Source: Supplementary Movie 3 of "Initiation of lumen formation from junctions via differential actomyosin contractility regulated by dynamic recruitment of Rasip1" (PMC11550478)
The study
The authors use live reporters, photoconversion, drugs and optogenetics in living zebrafish embryos to ask how endothelial cells sort junctional proteins from apical surface when a new lumen forms. The vessel studied is the dorsal longitudinal anastomotic vessel (DLAV), built where tip cells of neighbouring sprouts meet.

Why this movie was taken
It is part of the basic description of where two proteins sit at the contact between tip cells. No mutant or drug treatment is stated. Cdh5-Venus (green) reports the adherens junction protein VE-cadherin; Rasip1-Scarlet-I (magenta) reports Rasip1, a vascular regulator of Rho GTPases. Three panels show the same field: left, merge; middle, green alone; right, magenta alone. Imaging starts at about 30 hours post-fertilization on a confocal microscope. The printed clock runs from 00:00 to 64:24, apparently min:s, with roughly 2.3 min between distinct images. No scale bar is visible; signals are noisy.

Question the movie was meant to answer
How are Cdh5 and Rasip1 distributed at the contact site, relative to each other, and does this change over time?

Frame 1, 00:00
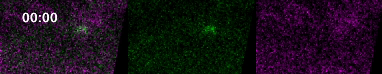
The DLAV forms along the back of the embryo, where tip cells leading neighbouring sprouts touch and join. VE-cadherin molecules on the two cells bind each other across the gap, and catenins tie them to actin, so a first touch can become a stable adhesion. In other work on these anastomoses, the initial spot of junction widens into a ring, and the membrane inside it becomes apical and later lines the lumen (PMC8380458). Rasip1 acts with Rap1 and its partners to restrain RhoA and actomyosin tension, and vessels lacking it form lumens poorly. The movie asks whether Rasip1 shares the young junction with VE-cadherin or occupies a separate domain, and whether that relation changes as the contact matures.

At the start, the tip cells appear to have only just made contact: Cdh5 is gathered in one small, uneven patch, with no ring and no cleared centre resolved. Rasip1 shows no comparably sharp focus, which agrees with fixed embryos, where it was absent from newly formed contacts (PMC8380458). Its signal is only faintly raised over the patch and in a broad haze dorsal to it. The haze has no Cdh5 counterpart, so it may be background from overlying tissue rather than a pool in a tip cell.

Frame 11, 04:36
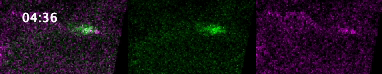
The tip cells are building up their contact, and Rasip1 has now joined it. The Cdh5 patch brightens and roughly doubles in length over these minutes, so more VE-cadherin is clustering as the two membranes share a longer interface. Rasip1 shows foci by about two minutes and a distinct short streak by 04:36. Rasip1 is probably being drawn to the membrane at the new adhesion; in cultured endothelium this needs binding to the receptor HEG1 and to Rap1 (PMC4733052). The dorsal haze fades on one side of the contact but brightens on the other, so it does not behave like a pool emptying onto the junction.

The two proteins overlap only partly. Rasip1 coincides with one half of the Cdh5 patch and is strongest at that end, reaching slightly past it; the other half has Cdh5 with little Rasip1. This could be early sorting or uneven recruitment, and since channels taken in sequence can shift on a moving contact, it is not yet an apical domain. No ring is resolved. A faint Rasip1 line leading toward the contact follows the edge of the haze, so it cannot be assigned to a tip cell.

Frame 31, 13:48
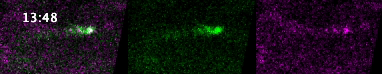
The tip cells are now consolidating their contact rather than lengthening it, and Rasip1 and VE-cadherin are concentrating together. By 06:54 Rasip1 foci extend along most of the Cdh5 patch, so the half that lacked Rasip1 at 04:36 was probably just late to recruit it, which weakens the early-sorting reading. From 09:12 a compact Cdh5 cluster stands out at one end of the patch, and the strongest Rasip1 focus coincides with it instead of reaching past it. The rest of the contact keeps weaker, uneven Cdh5 with scattered Rasip1.

VE-cadherin is probably being clustered and held by actin at that end, with Rasip1 recruited to the same complex, perhaps through Rap1. Cdh5 there stays bright through 13:48, while Rasip1 dims at 11:30 and partly recovers, which could be turnover or noise. No ring or Rasip1-only centre is resolved, so at this stage Rasip1 looks junctional, although a very small apical patch inside the cluster would look the same.

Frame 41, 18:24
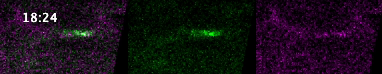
The tip cells are redistributing adhesion along a contact of roughly constant length, and the dense cluster at one end is loosening. VE-cadherin stays compact there at 16:06, but by 18:24 its brightest part is smaller and sits slightly inward, with weaker Cdh5 continuing to the end of the contact. The whole patch also looks a little narrower, as if the junction were being drawn into line with the vessel axis or had turned in the view. Actin-driven flow of cadherin clusters or local endocytosis could explain this; a slight focus change could too.

Rasip1 keeps its foci through 16:06, then falls by 18:24 to a broken row of weak foci, still confined to the Cdh5-bearing contact. Total Cdh5 and total Rasip1 both drop by about 30% from 13:48 to 18:24, so this dimming does not show that Rasip1 is held less stably than the cadherin; a shared focus change or loosening of the whole adhesion fits as well. The brightest Rasip1 focus still coincides with the Cdh5 peak, so there is no sign of sorting, and no ring or cleared centre is resolved.

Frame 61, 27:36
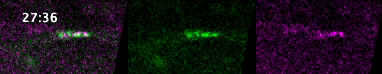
The tip cells are rebuilding the contact: Rasip1 returns to it while VE-cadherin regroups into several clusters. Cdh5 first condenses into a bright bar at one end by 20:42. That bar then splits into two clusters by 25:18, and Cdh5 refills the weaker half by 27:36, with only a slight gain in length. This suggests cadherin clusters are being remodelled, probably by actin and trafficking, within an adhesion that persists.

Rasip1 is already back as a streak along the Cdh5 bar at 20:42, is strongest in two separate foci at 23:00, and reaches its highest level so far as an almost continuous streak at 27:36. Bleaching therefore cannot explain its earlier loss. Cdh5 recovered at the same time at first, so focus may have contributed, but Rasip1 goes on rising to 27:36 more than Cdh5 does, which points to further recruitment. A faint Rasip1 haze beside the contact lies dorsal to the weak Cdh5 signal that outlines the sprout, so it marks either the sprout's dorsal edge or overlying tissue.

The streak lies within the Cdh5 patch, and Cdh5 extends slightly past it at both ends. That hints at Rasip1 favouring the interior, but most foci still overlap Cdh5. The broader half of the Cdh5 patch looks mottled, sometimes forked, which could be a small loop opening, but no clear ring is resolved.

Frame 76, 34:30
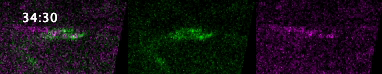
The tip cells appear to be opening their contact from a narrow bar into a broader junction, the best evidence so far for an early ring. The Cdh5 bar bends by 29:54, arches over its broader half by 32:12, and by 34:30 shows two uneven strands with weaker signal between them. It is also roughly a quarter longer, mostly through faint signal added at the broader end. Total Cdh5 changes little, so VE-cadherin is probably moving to the rim as the shared membrane expands, though a folded or tilting junction could look similar.

Rasip1 contracts from a streak to two main foci at 32:12, one tucked beneath the Cdh5 arch and one beside the bright Cdh5 cluster. By 34:30 weaker foci lie partly between the strands, but others still overlap the lower one. Across the contact, Rasip1 no longer brightens where Cdh5 is brightest, as it had done until now; by 32:12 it is about equal in Cdh5-rich and Cdh5-poor parts. This favours the start of sorting over simple co-clustering, without yet showing a clean apical domain. The Rasip1 haze beside the contact now forms a faint band reaching it, along the dorsal side of the sprout's weak Cdh5 outline; it may be the sprout's edge or overlying tissue.

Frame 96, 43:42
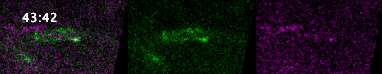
The tip cells keep reshaping their junction into a long, narrow loop, strengthening the ring reading, while Rasip1 almost disappears from it. VE-cadherin holds two uneven strands through most frames. By 43:42 they are joined at one end by the persistent bright Cdh5 cluster and at the other by a newly distinct edge. The middle is dimmer but still meshed, with several small Cdh5-poor pockets at 41:24 and 43:42, so it is not one cleared centre. Contact length and total Cdh5 change little, so cadherin is probably being rearranged toward the rim rather than added, though a tilted or folded junction remains possible.

Rasip1 on the contact falls steadily, by about three quarters from 34:30 to 43:42. At 36:48 and 41:24 its weak foci lie near or between the strands, but at 43:42 the one clear focus coincides with the bright Cdh5 cluster. Because Cdh5 holds its level, Rasip1 is probably leaving the contact selectively, and the adhesion persists with little of it; focus drift would be expected to dim both. The sorting suggested at 34:30 is therefore not sustained. The Rasip1 band dorsal to the contact keeps its brightness, so general bleaching is also unlikely. The band lies outside the sprout's weak Cdh5 outline, so it need not be a cell-body pool.

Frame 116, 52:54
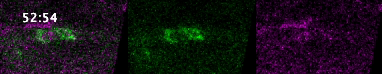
The tip cells are clearing VE-cadherin from parts of their contact, and Rasip1 now occupies such clearings, the clearest complementary pattern so far. At 46:00 one Rasip1 focus sits inside a very small closed loop of Cdh5 near the middle of the contact. The compact Cdh5 cluster that persisted at one end spreads into a broader, mottled patch by 48:18. By 50:36 Cdh5 forms two domains with a weak zone between them, and by 52:54 the domain at the opposite end is a C-shaped arc open toward that zone. Overall contact length changes little, so cadherin is probably being redistributed within the contact by actin flow or endocytosis.

Rasip1 spreads weakly along the contact at 48:18, then forms a diffuse patch in the weak zone at 50:36 and 52:54. There it is about one and a half times as bright as over the Cdh5 arc and about three times as bright as over the other domain, although Cdh5 is less than half as bright. This revives the sorting dismissed at 43:42, probably as a nascent apical patch rimmed by junction. Some Rasip1 still overlaps Cdh5 at the other end, so separation is incomplete. The Rasip1 band dorsal to the contact now reaches over the gap and is continuous with the patch, so some of that signal may come from the band, and the Cdh5 rim is not closed.

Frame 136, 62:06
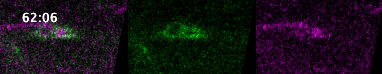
The tip cells have now organised VE-cadherin into a more continuous rim, with Rasip1 building up inside part of it. At 55:12 Cdh5 still forms two domains, with diffuse Rasip1 in the weak zone between them. By 59:48 a lower Cdh5 strand links the domains, and at 62:06 an upper arch encloses a clear, Cdh5-poor hole, so the rim that was open at 52:54 looks nearly closed. Cadherin is probably being cleared from the interior and held at the edge by actin.

Rasip1 on the contact climbs to its highest level of the movie and shifts toward the other domain: a focus sits in its small hollow at 57:30, then grows into the strongest contact patch by 62:06, set in a dip of Cdh5 with brighter Cdh5 all round. This supports sorting toward an inner, probably apical domain, but the dip still holds some Cdh5, while the clearest hole holds only about a quarter as much Rasip1 as the patch. Cadherin clearance and Rasip1 enrichment are therefore not tightly matched, and the two compartments may be separate apical pockets or one folded surface. No lumen is shown directly. The Rasip1 band persists along the dorsal side of the contact with almost no Cdh5, so it may be the sprout's dorsal edge or overlying tissue.

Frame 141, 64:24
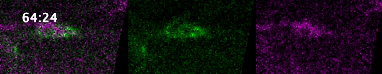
The tip cells keep their two proteins only partly separated as the movie ends. VE-cadherin stays mottled, with its brightest spots in the domain at one end, but that domain as a whole dims slightly. The hole that looked nearly closed at 62:06 now holds about twice as much Cdh5 and is hard to make out, so that rim was either short-lived or has left the focal plane.

Rasip1 spreads from its compact patch into a broader, oblique band, strongest over weaker Cdh5 and along the contact's upper edge. It is only weak at the bright Cdh5 spots. Part of it fills one small Cdh5-poor hollow with brighter Cdh5 around it, but most of it is not enclosed. Total Rasip1 on the contact does not rise, and the band alongside dims only slightly, so movement of Rasip1 from that band onto the contact is not shown.

Across the hour, Rasip1 joins the early Cdh5 patch, largely overlaps it, nearly vanishes, then returns mostly in Cdh5-poor zones. This fits gradual, reversible sorting toward a probably apical interior, without showing a stable ring or lumen.

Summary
Tip cells of neighbouring sprouts join to build the DLAV by clustering VE-cadherin where they touch. In other work, this first spot widens into a junctional ring around apical membrane (PMC8380458), and Rasip1 limits RhoA-driven tension. Here the cells begin with one small Cdh5 patch and no distinct Rasip1 focus (00:00). By 04:36 the patch has roughly doubled in length and carries a Rasip1 streak. By 13:48 the strongest Rasip1 focus coincides with a dense Cdh5 cluster, so both proteins are gathering at the young adhesion. Both dim at 18:24 and recover, with Rasip1 reaching an early high at 27:36. At 34:30 the contact is broader, with two uneven Cdh5 strands, probably an early loop. Rasip1 then falls by about three quarters by 43:42 while Cdh5 holds its level. It returns in Cdh5-poor places: inside a tiny Cdh5 loop at 46:00 and between two Cdh5 domains at 52:54. A Cdh5 rim looks nearly closed at 62:06, when contact Rasip1 is highest, but is indistinct at 64:24, when Rasip1 forms a broad band over weaker Cdh5. No lumen is shown directly.

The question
The movie answers this partly. Both proteins occupy the contact, and their relation changes. Rasip1 is not distinct at first (00:00), arrives within minutes, and largely overlaps Cdh5 early: until 27:36 it is about two to six times brighter in the Cdh5-richest parts than in the poorest. From 32:12 that preference is mostly lost, and Rasip1 often lies between or beside Cdh5-rich regions (46:00, 52:54, 62:06, 64:24), while Cdh5 is more peripheral. This fits sorting of Rasip1 toward a probably apical interior with VE-cadherin at the rim. It also matches the sequence in fixed embryos: absent from new contacts, on junctional patches, then inside the ring (PMC8380458). The trend is not steady: at 43:42 the clear Rasip1 focus is back on the Cdh5 cluster, and overlap persists to the end. Noise, focus drift, cell outlines shown only by faint Cdh5 and the lack of an apical marker prevent a firm assignment.

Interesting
First, Rasip1 leaves and rejoins a contact whose Cdh5 level holds, briefly at 11:30 and strongly from 34:30 to 43:42, before returning at 46:00. Rasip1 may exchange faster than the cadherin that holds the cells together. Confidence is moderate, because focus would be expected to dim both proteins, as perhaps at 18:24; FRAP of both reporters in full z-stacks would test it.

Second, Cdh5 opens into several small pockets (41:24–62:06), and the clearest hole at 62:06 holds only weak Rasip1 while a neighbouring dip holds the strongest. Cadherin clearance may not require local Rasip1 enrichment, and separate apical pockets might later merge. Confidence is low, since one folded surface could look alike. Faster volumetric imaging with an apical marker, and Cdh5 imaging in *rasip1* mutants, would separate these.

Third, a Rasip1 band lies dorsal to the contact with little matching Cdh5 (34:30, 52:54). It runs outside the faint Cdh5 outline of the sprout, so it may be the sprout's dorsal edge, or background from overlying tissue, rather than a cytoplasmic pool supplying the contact. The band itself is convincing, but its identity is open and no transfer is shown; a membrane marker, and embryos without the Rasip1 reporter, would test it.

